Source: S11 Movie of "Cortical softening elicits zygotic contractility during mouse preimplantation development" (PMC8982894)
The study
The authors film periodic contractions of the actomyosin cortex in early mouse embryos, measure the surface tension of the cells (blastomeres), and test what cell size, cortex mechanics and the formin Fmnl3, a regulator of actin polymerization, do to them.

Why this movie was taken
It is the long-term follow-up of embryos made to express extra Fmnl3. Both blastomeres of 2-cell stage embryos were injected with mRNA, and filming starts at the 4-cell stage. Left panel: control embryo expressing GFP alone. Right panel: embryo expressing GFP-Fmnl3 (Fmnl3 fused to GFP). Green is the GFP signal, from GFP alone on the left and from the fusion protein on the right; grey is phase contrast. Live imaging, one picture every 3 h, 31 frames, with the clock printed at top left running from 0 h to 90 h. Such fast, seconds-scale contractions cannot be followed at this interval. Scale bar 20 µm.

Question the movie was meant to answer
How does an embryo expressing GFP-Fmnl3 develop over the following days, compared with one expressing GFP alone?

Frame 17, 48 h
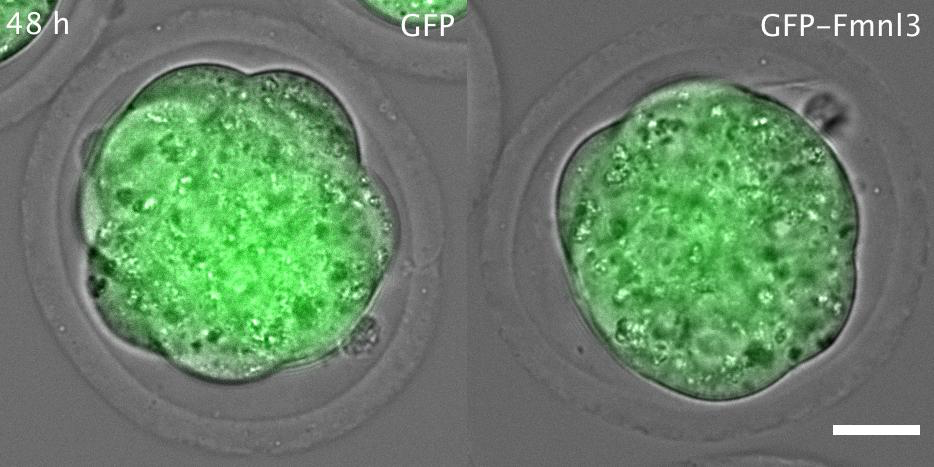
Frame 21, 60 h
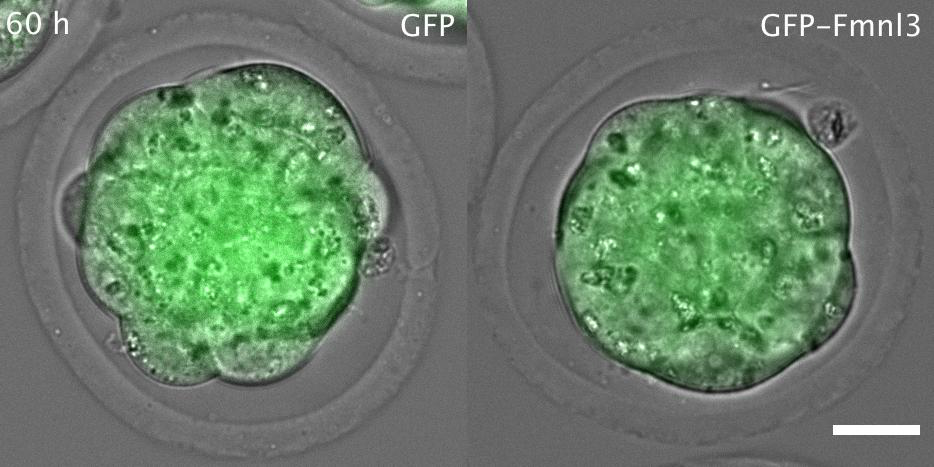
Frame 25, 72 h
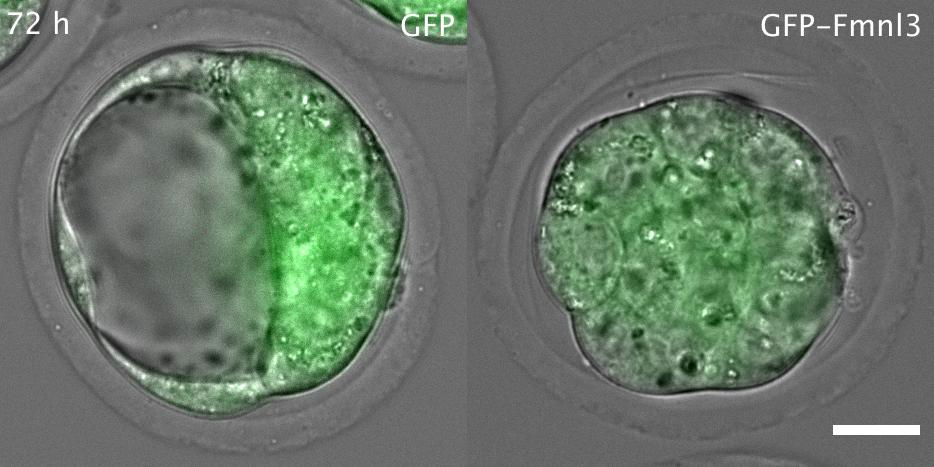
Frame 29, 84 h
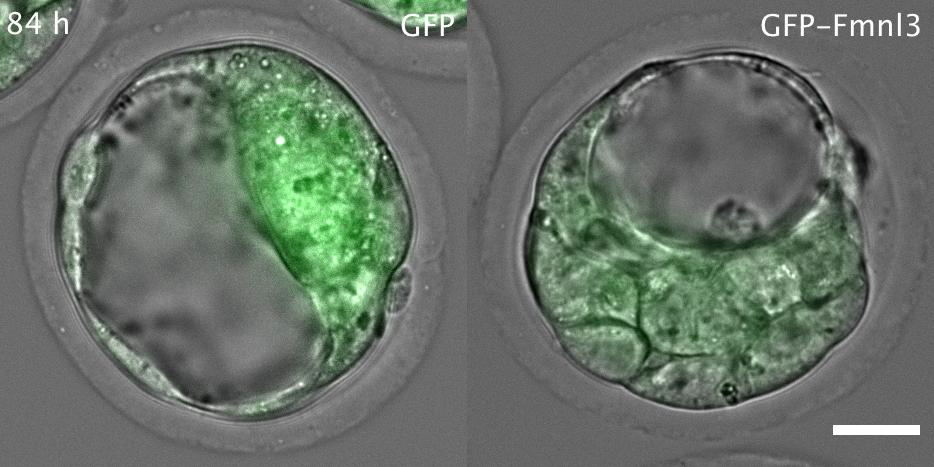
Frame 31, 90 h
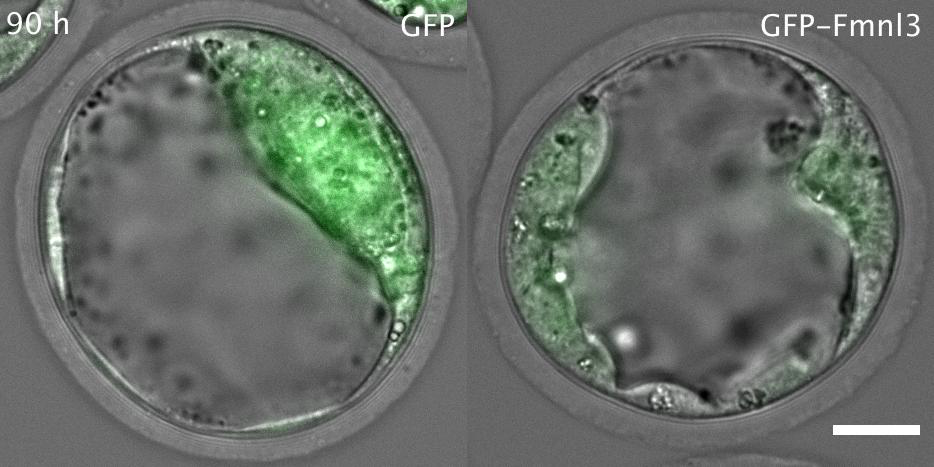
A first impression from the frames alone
The presumed inner cell mass is opened by fluid and apparently split into two opposite cell masses. Seen: at 84 h one cavity faces a thick cell mass. At 87 h a second large fluid profile occupies that mass, leaving a bridge of cells across the embryo. At 90 h one cavity remains, with cell masses on the two opposite walls near the bridge's anchor points. Known: in normal embryos, small fluid pockets usually coalesce early and the inner cells stay together at one pole. Inference: two large lumens matured apart, and their fusion tore or retracted the cells between them. This could scatter the inner cells or divide one inner cell mass in two, a geometry relevant to twinning. The masses could also be only thick trophectoderm, or the inner cell mass may lie out of plane.

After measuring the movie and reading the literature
A second cavity opens beneath presumed inner cells
In one of one filmed embryos carrying extra Fmnl3, a second fluid space opened inside the thick cell mass and left a bridge of cells that was gone from view three hours later, but whether this divided the future-fetus cells cannot be told from a single image plane.

What cannot be shown comes first. The movie has one plane every 3 h, no lineage marker, and one embryo per condition. Sealing of two lumens, tearing of a bridge, splitting of the inner cell mass and any role of Fmnl3 are therefore untested. A defocus simulation, the one focus test possible, was inconclusive.

What is seen, in 1 of 1 GFP-Fmnl3 embryo and 0 of 1 control, is this. At 84 h a round cavity of about 1700 µm² lies above a mass several cells deep. At 87 h it has shrunk to about 1120 µm², and a second space of about 1220 µm² lies below, under a bridge of cells roughly 15 µm thick. At 90 h there is one waisted cavity of about 3790 µm² with a mass on each side. GFP agrees: the bridge band drops from 19.9 to 1.8 units, leaving 57% of the signal on the left and 35% on the right. Debris landmarks and unrepeated frames make gross rotation or splicing unlikely.

The best reading is that a new fluid space opened between the outer layer and deeper cells. Several measurements limit it further. Summed cavity volume hardly changed from 84 to 87 h (about 53 to 60 pL) while the first cavity lost a third of its section, which suits fluid moving within connected spaces. At 90 h the rows of the old bridge keep a GFP haze of 2.2 units, against 0.19 above and 0.71 below; a bridge 20 µm out of focus would give a similar value. Sharpness relative to the control panel also drifts from 0.98 to 0.91. The haze may instead be spill from the side masses. I therefore put two separated inner-cell groups at only 0.2.

The control collapsed at 78 h and re-expanded with one mass, so such a missed event remains possible here.

The paper says these embryos formed blastocysts normally. S6E shows this embryo at the 84 h single-cavity view, and Fig 4, S5 and S7 Table stop at the 8-cell stage or earlier. The later bridge is not described in the passages found.

The nearest paper opened, a 2024 review, already proposes that cavitation or re-expansion splits a loose inner cell mass; double OCT4-positive masses are counted in cultured mouse blastocysts. What remains new is a single filmed, unproven example. The second focal plane named in Methods, if kept for this embryo, is the cheapest test; SOX2 and CDX2 staining in many embryos would decide.

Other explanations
Rivals overlap and do not sum to one.
1. One continuous C- or U-shaped cavity around a ridge or pillar of cells, 0.45. For: near-constant volume 84-87 h, one plane. Against: no lower cavity in plane at 84 h; the bridge spans the whole width.
2. Bridge or inner cell mass intact but out of plane at 90 h, 0.4. For: haze of 2.2 in the bridge rows; a bridge defocused by 20 µm, with plausible clip offsets of 3-6 units, predicts 0.8-5.0, and the observed 2.06 lies inside. Panel GFP total fell to 0.63 in the last step, control 0.83. Against: a bridge only 10 µm off predicts 3.3-11.2 at offsets 0-6, above the observed value; at offset 10 it predicts 1.3-3.1, so even this depends on an unknown offset. The GFP drop alone is weak, because the control total also fell on expansion and rose on collapse.
3. One inner cell mass on the left (57% of GFP), the right mass being a retracted strand or thick trophectoderm, 0.4. For: unequal shares. Against: similar peak local brightness, about 28 units each.
4. Missed collapse and re-expansion, 0.2. For: the control collapsed at 78 h and re-expanded with one mass. Against: diameter never falls in available frames.
5. Rotation, focus or splice artefact making the second cavity at 87 h, 0.05. For: relative sharpness drifts down. Against: debris landmarks and no repeated frames.

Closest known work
Nearest: PMC11532623 (opened at passages), a 2024 twinning review. Same: multi-point cavitation or collapse/re-expansion is proposed to split a loose inner cell mass, and double masses in mouse and human blastocysts are cited. Left as new: only one filmed example of a large second cavity and cell bridge in a GFP-Fmnl3 embryo inside its zona, with the split itself unproven.
PMC4682972 (opened at passages): double OCT4-positive masses in 12.5% (39/312) of 8-shaped and 1.9% (10/526) of U-shaped hatching mouse blastocysts; 3.9% and 3.5% in two culture groups, none in vivo. Differs: hatching or hatched, markers used.
PMC8445475 (opened at passages): theory in which two pumping lumens grow, collide and merge, as may occur late in mouse blastocoel formation. Differs: no split mass.
PMC6912163 (opened at passages): microlumina coalesce over 2-3 h. Differs: small and early.
PMC8096435 (opened at passages): the one hit concerns vacuoles, not two blastocoels.
PMC4682124 (abstract only): two inner masses in one human blastocyst.
PMC9366165 (abstract only): cytoplasmic strings; the bridge here is far thicker.
One search for Fmnl3 and the blastocyst cavity found only the source paper as relevant.

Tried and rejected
Automatic segmentation: outlines failed on the right panel, all its areas and GFP-in-cavity values are discarded, including the control value quoted before. Control cells beside the collapsed cavity at 78 h read 37.3 of a 99th percentile of 96.0, but that embryo is about three times brighter, so it is not a matched sensitivity control. GFP total as a count of missing cells: rejected, display clipping. GFP as an inner-cell marker: rejected, both blastomeres were injected. Later cavitation (81 h against 66 h) as a Fmnl3 effect: rejected, one embryo each. Defocus simulation of the 87 h bridge: inconclusive.

